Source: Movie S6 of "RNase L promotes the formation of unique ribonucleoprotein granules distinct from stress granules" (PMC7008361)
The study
The authors transfect human cells with poly(I·C), a synthetic double-stranded RNA that mimics viral infection, and study how cytoplasmic RNA-protein granules relate to the antiviral endoribonuclease RNase L and the kinase PKR.

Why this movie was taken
To follow granule proteins in many individual living cells over time. The cells are A549 (human lung line) stably expressing mRuby-2–PABPC1 (red), a poly(A)-binding protein commonly used as a stress granule marker. They are most likely wild type, with RNase L present; other movies show RNase L knockout cells. Single panel, spinning-disk confocal. White numbers in the first frame label individual cells. The red clock runs from 00:30 to 13:30, read as hours:minutes, about 10 min per frame over 79 frames; time zero is probably transfection, but this is not stated. No scale is given.

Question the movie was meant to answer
How, if at all, does the distribution of PABPC1 in individual cells change after poly(I·C), when, and in how many cells?

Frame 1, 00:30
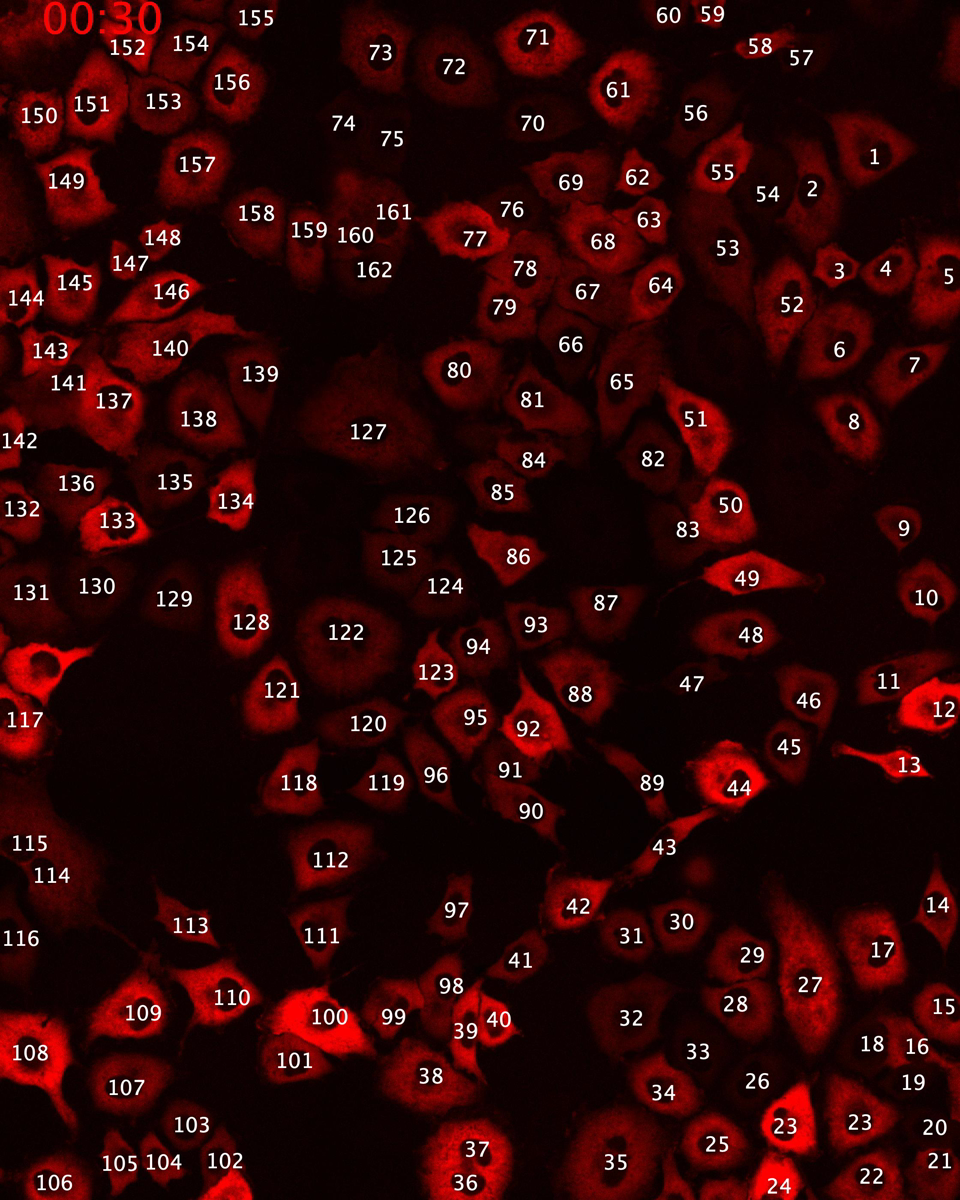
These A549 lung epithelial cells carry mRuby-2–PABPC1, which binds the poly(A) tails of mRNAs and helps stabilise and translate them. PABPC1 shuttles through the nucleus, but binding to abundant cytoplasmic mRNA normally keeps most of it in the cytoplasm, so its location partly reports where poly(A) RNA is and how much remains. Transfected poly(I·C) should engage two sensors. PKR phosphorylates eIF2α and blocks initiation, and the mRNPs released from ribosomes can condense into stress granules. OAS enzymes make 2-5A, which activates RNase L to cut single-stranded RNA; in other work this destroys most cytoplasmic mRNA. The experiment asks which outcome each of roughly 160 numbered cells shows, and when, since transfection dose and sensor activation probably differ between cells.

At 00:30 the cells still look unstressed. PABPC1 fills the cytoplasm smoothly and is excluded from the nucleus, clearly so in cells 109, 110 and 112, and I see no distinct granules at this resolution. Cells 100 and 108 hold far more reporter than 114 or 120, probably reflecting uneven transgene expression. If this is 30 minutes after transfection, too little dsRNA has probably reached the cytosol to trigger a visible response.

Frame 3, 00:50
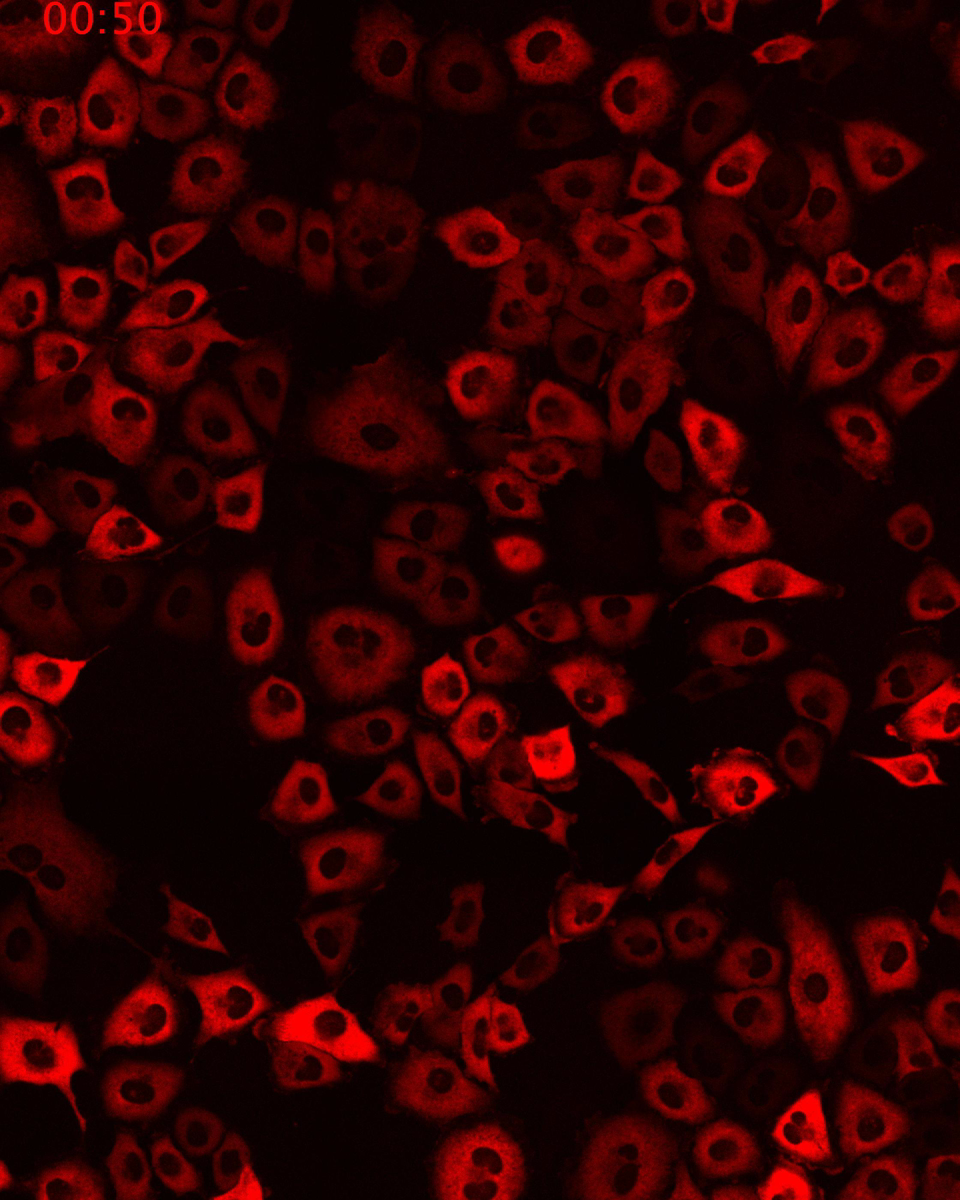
The antiviral response has not visibly begun: across the population PABPC1 still fills the cytoplasm smoothly, stays low in nuclei and forms no clear granules. With the labels gone, nuclear exclusion can be seen in most cells, so there is no sign yet of mRNA loss large enough to free PABPC1 into nuclei, or of mRNPs condensing into stress granules. The field-wide brightening, mostly between 00:30 and 00:40, is probably a focus change rather than new reporter synthesis.

A few cells change shape. Cell 86 pulls in its pointed edge and by 00:50 is a small, bright ball with no obvious nuclear void. This fits rounding for mitosis, when nuclear envelope breakdown would let PABPC1 mix throughout, but detachment or death remains possible until it divides or does not. Cell 92 retracts its long process and becomes compact, and cell 82 narrows; neither change is a specific sign of dsRNA sensing.

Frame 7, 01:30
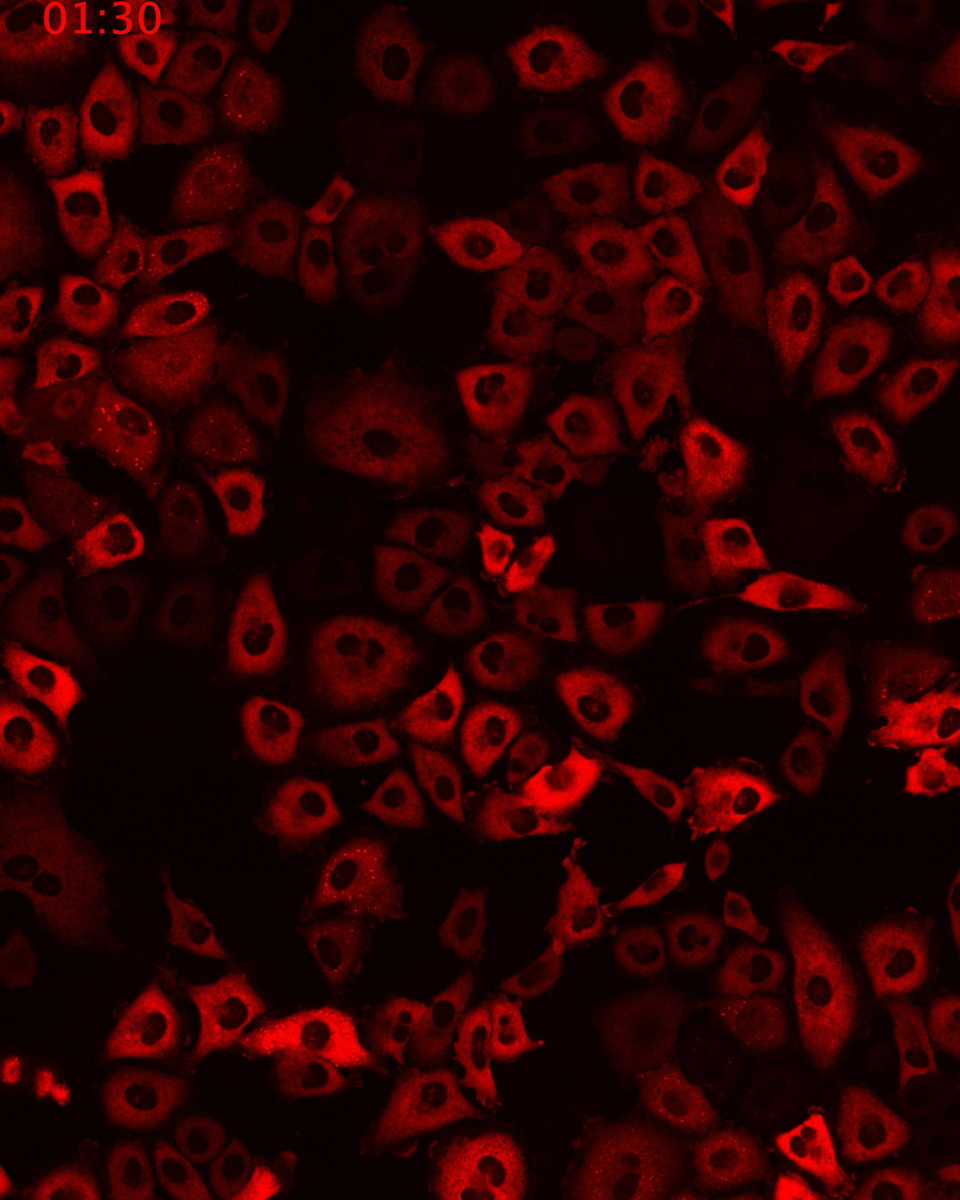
The antiviral response has now visibly begun in a minority of cells. The first small PABPC1 puncta appear by 01:00 in a few upper left cells, and by 01:30 I count about 20 responders there, at the right edge, in the lower centre and in a lower right cluster, while most neighbours remain smooth. Scattered onset fits uneven dsRNA delivery or sensing.

In several responders, such as the pair near the upper left edge and two at the right edge, the cytoplasm dims and the nuclear void fades. Puncta come first in many, but upper left cell 141 dims and its nucleus already outshines its cytoplasm with no clear puncta. PABPC1 is therefore probably losing cytoplasmic binding sites and entering the nucleus, as expected if RNase L is destroying mRNA. PKR-driven stress granules alone would not readily explain that shift, though PABPC1 alone cannot say what kind of granules these are.

Cell 86 splits around 01:10 into two daughters that are respreading by 01:30, and cell 82 has split by 01:30, confirming mitosis in both. A bright cell near the lower left rounds and breaks into bodies; division or death remains open.

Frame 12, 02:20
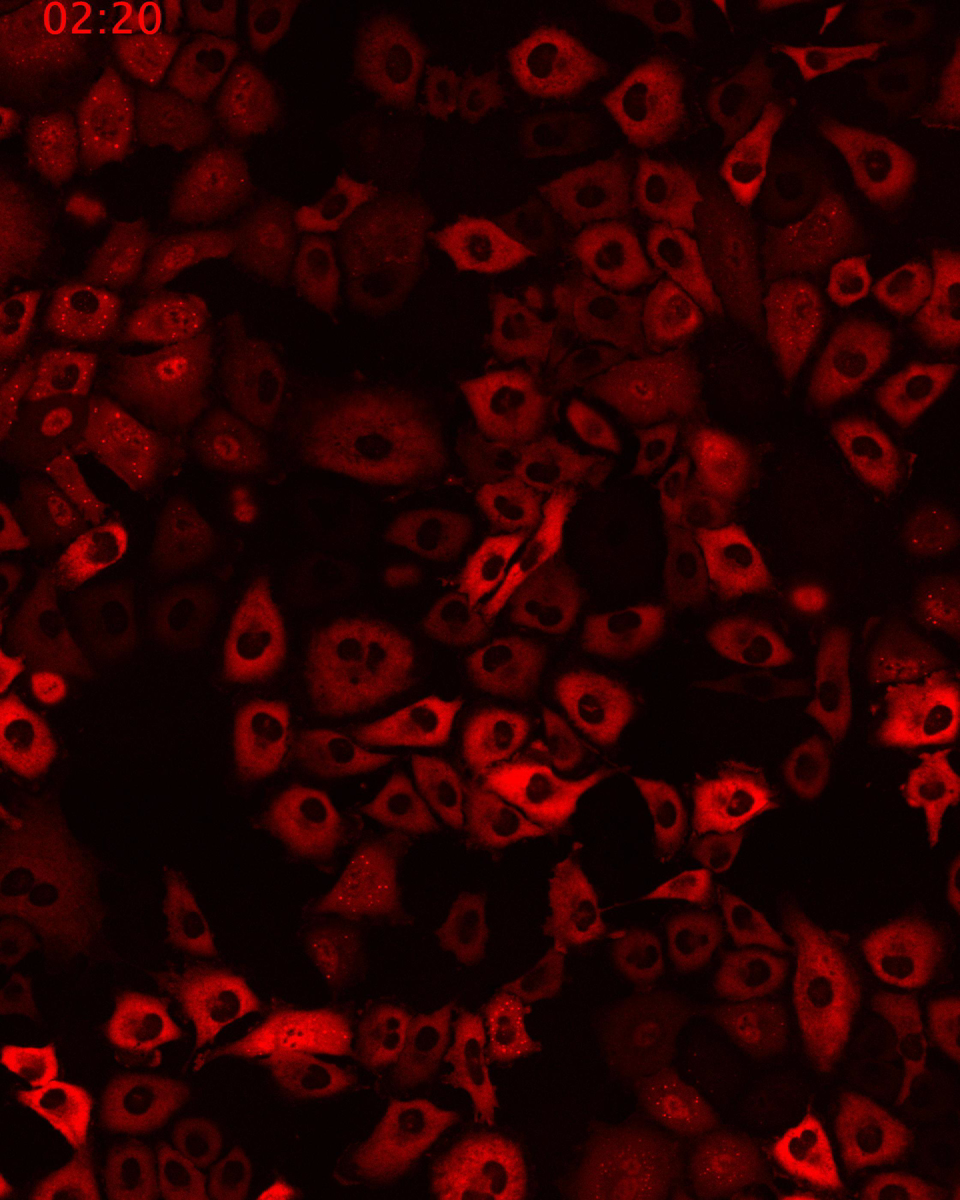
The antiviral response is spreading and advancing: I now count roughly 40 responders, most densely in the upper left group, while the majority still keep PABPC1 smooth and out of the nucleus. Within responders, a cell near the upper left corner shows the order well: puncta appear around its nucleus at 01:40, and by 02:20 the nuclear void has filled. In several upper left neighbours the nucleus now outshines the cytoplasm, so PABPC1 is accumulating there rather than merely equalising. That strengthens the case for RNase L destroying cytoplasmic mRNA and freeing PABPC1 for import. Puncta persist during this shift, remaining small and scattered, so some PABPC1 stays in granules, whose identity this marker alone cannot settle.

The bright lower left cell did divide; its two daughters are respreading. A dim cell near the top also splits in two, so cells elsewhere still cycle. Other cells, including a spindle-shaped one toward the right, round up by 02:20; mitosis or death remains open.

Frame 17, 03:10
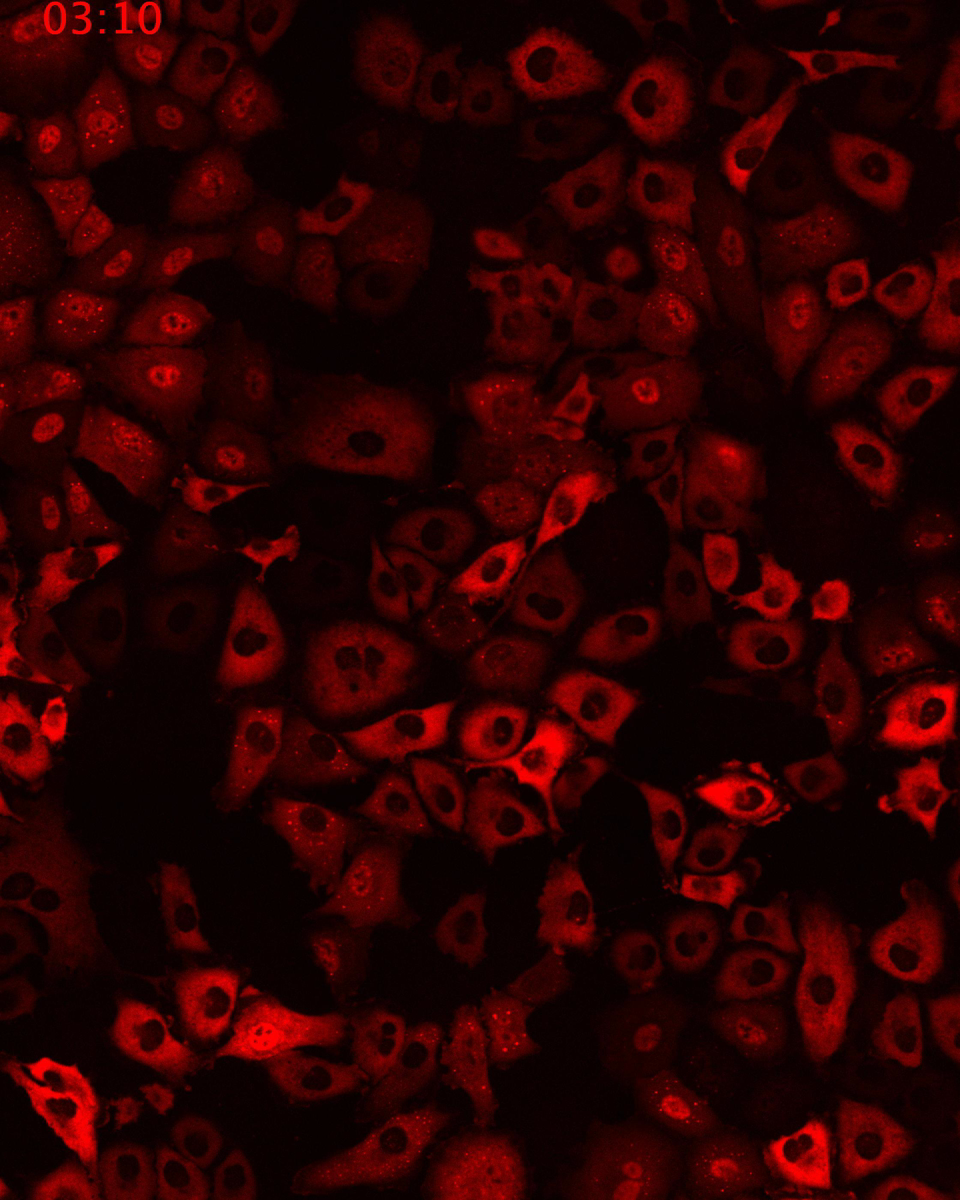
The antiviral response moves out of the upper left cluster into the centre and lower field. Perhaps 65 to 70 cells, about 40% of the population, now respond, though many still have smooth cytoplasmic PABPC1 and dark nuclei. New responders make the order clearer: a central cell, smooth with a dark nucleus at 02:20, has puncta by 02:50, and by 03:10 its cytoplasm has dimmed and its nuclear void has largely faded. One in the lower left centre has puncta but still excludes PABPC1 from its nucleus. Granule assembly therefore seems to precede import by tens of minutes, perhaps because the RNA loss needed to free PABPC1 takes longer to build up.

In early responders the nucleus stays bright, with no visible return to cytoplasmic PABPC1. Some nuclei look patchy, probably because PABPC1 avoids nucleoli or gathers in RNA-rich subdomains.

The rounded cell toward the right divided by 02:40, and its daughters are respreading. Several others also divided, so unaffected cells still cycle. Two upper central cells now look compact; their fate is open.

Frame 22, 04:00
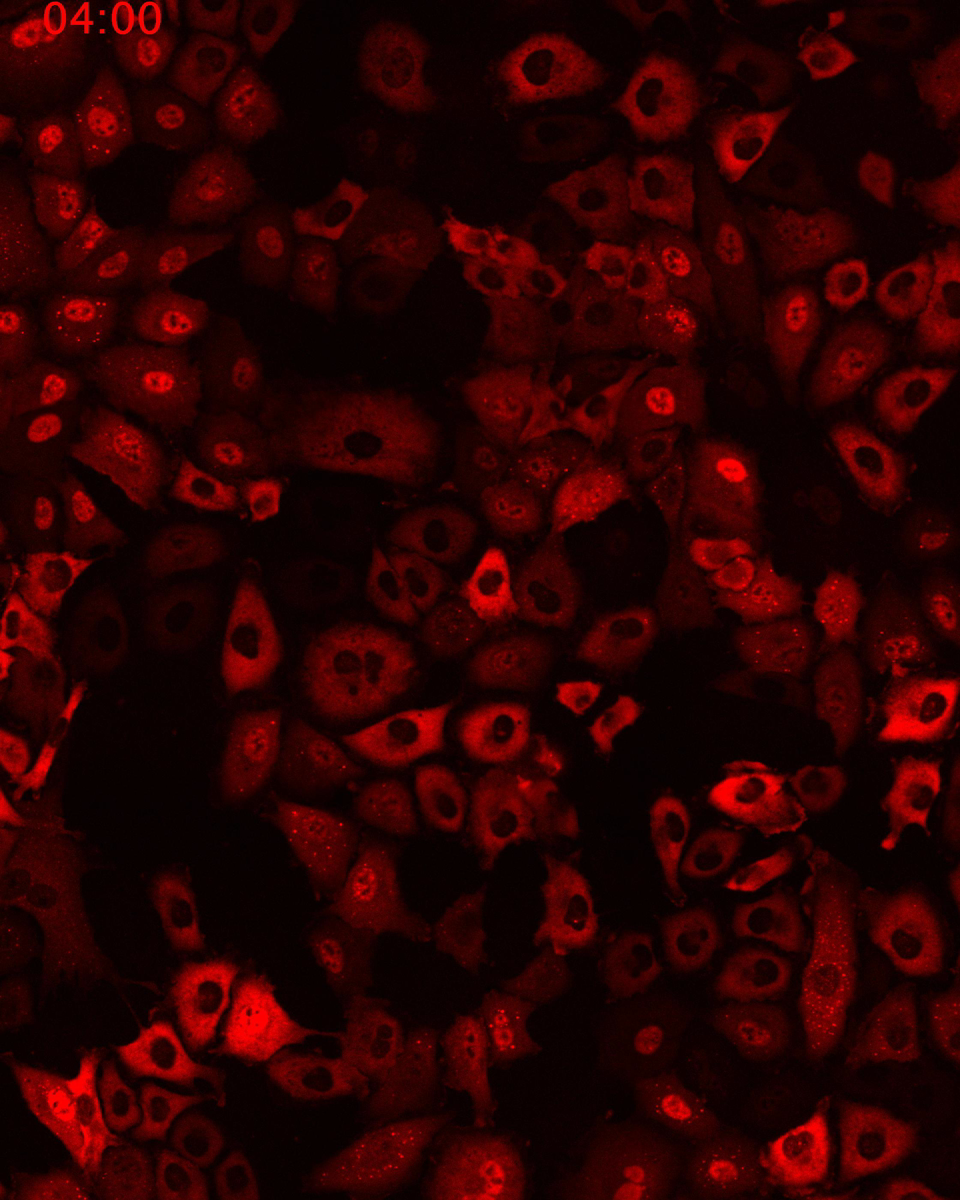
The antiviral response keeps recruiting cells, now also right of centre and in the lower right; I estimate about 85 responders, half the population. One cell right of centre, smooth with a dark nucleus at 03:10, gains puncta at 03:30 and has largely lost its nuclear void by 04:00, again granules first and import within about half an hour. Two compact neighbours, probably the daughters of the cell that divided by 02:40, become punctate nearly together, perhaps because they inherited similar dsRNA and sensor loads.

In established responders, nuclei stand out more sharply, strikingly just above that group, and none visibly reverts. This fits continued PABPC1 import with cytoplasmic mRNA still depleted, though puncta remain in several.

Unresponsive cells still cycle: two near the centre right round and split, and the compact upper central cells now appear as small daughter pairs. A bright central cell becomes a ball at 03:30, then irregular dim pieces by 04:00; division or death remains open.

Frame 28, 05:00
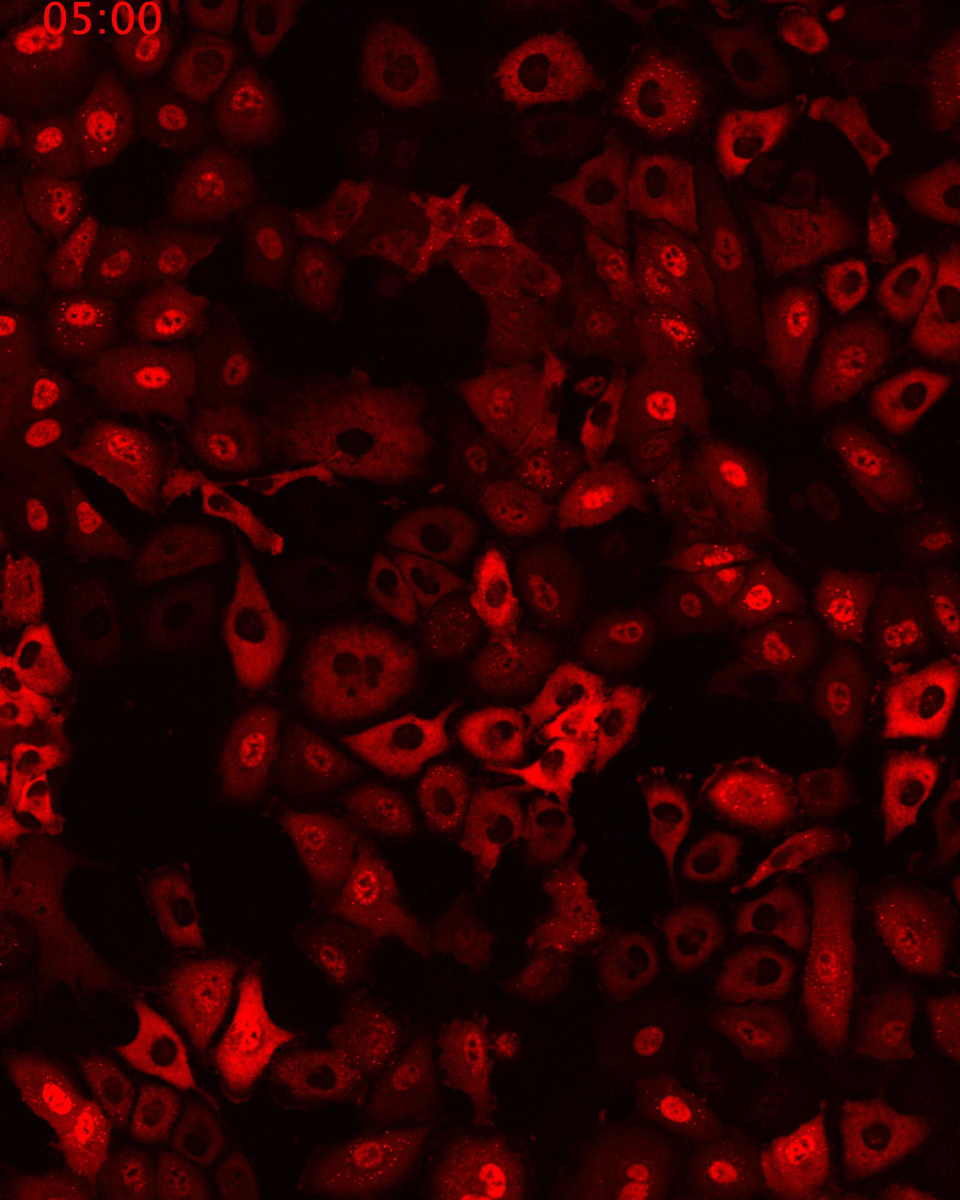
The antiviral response now reaches about 60% of the population, by my estimate around 100 cells, including bright cells that had looked unaffected. A lower central cell, smooth with a dark nucleus at 04:00, has puncta by 04:20 and has nearly lost its nuclear void by 05:00; a bright lower left cell follows the same course. High PABPC1 expression therefore does not block the shift. A large cell near the top now has puncta but still excludes PABPC1 from its nucleus.

In some responders, including one left of centre and the long cell at lower right, puncta become less obvious as the nucleus brightens. Granules may be shrinking as RNA is lost and PABPC1 leaves, though focus could contribute.

One punctate responder near the lower centre collapses into a small, ragged body between 04:50 and 05:00, probably dying; in other work RNase L activation promotes apoptosis through the ribotoxic stress kinase ZAKα (PMC11251458). The irregular central pieces I left open at 04:00 were dividing: two daughters brighten and respread from 04:10.

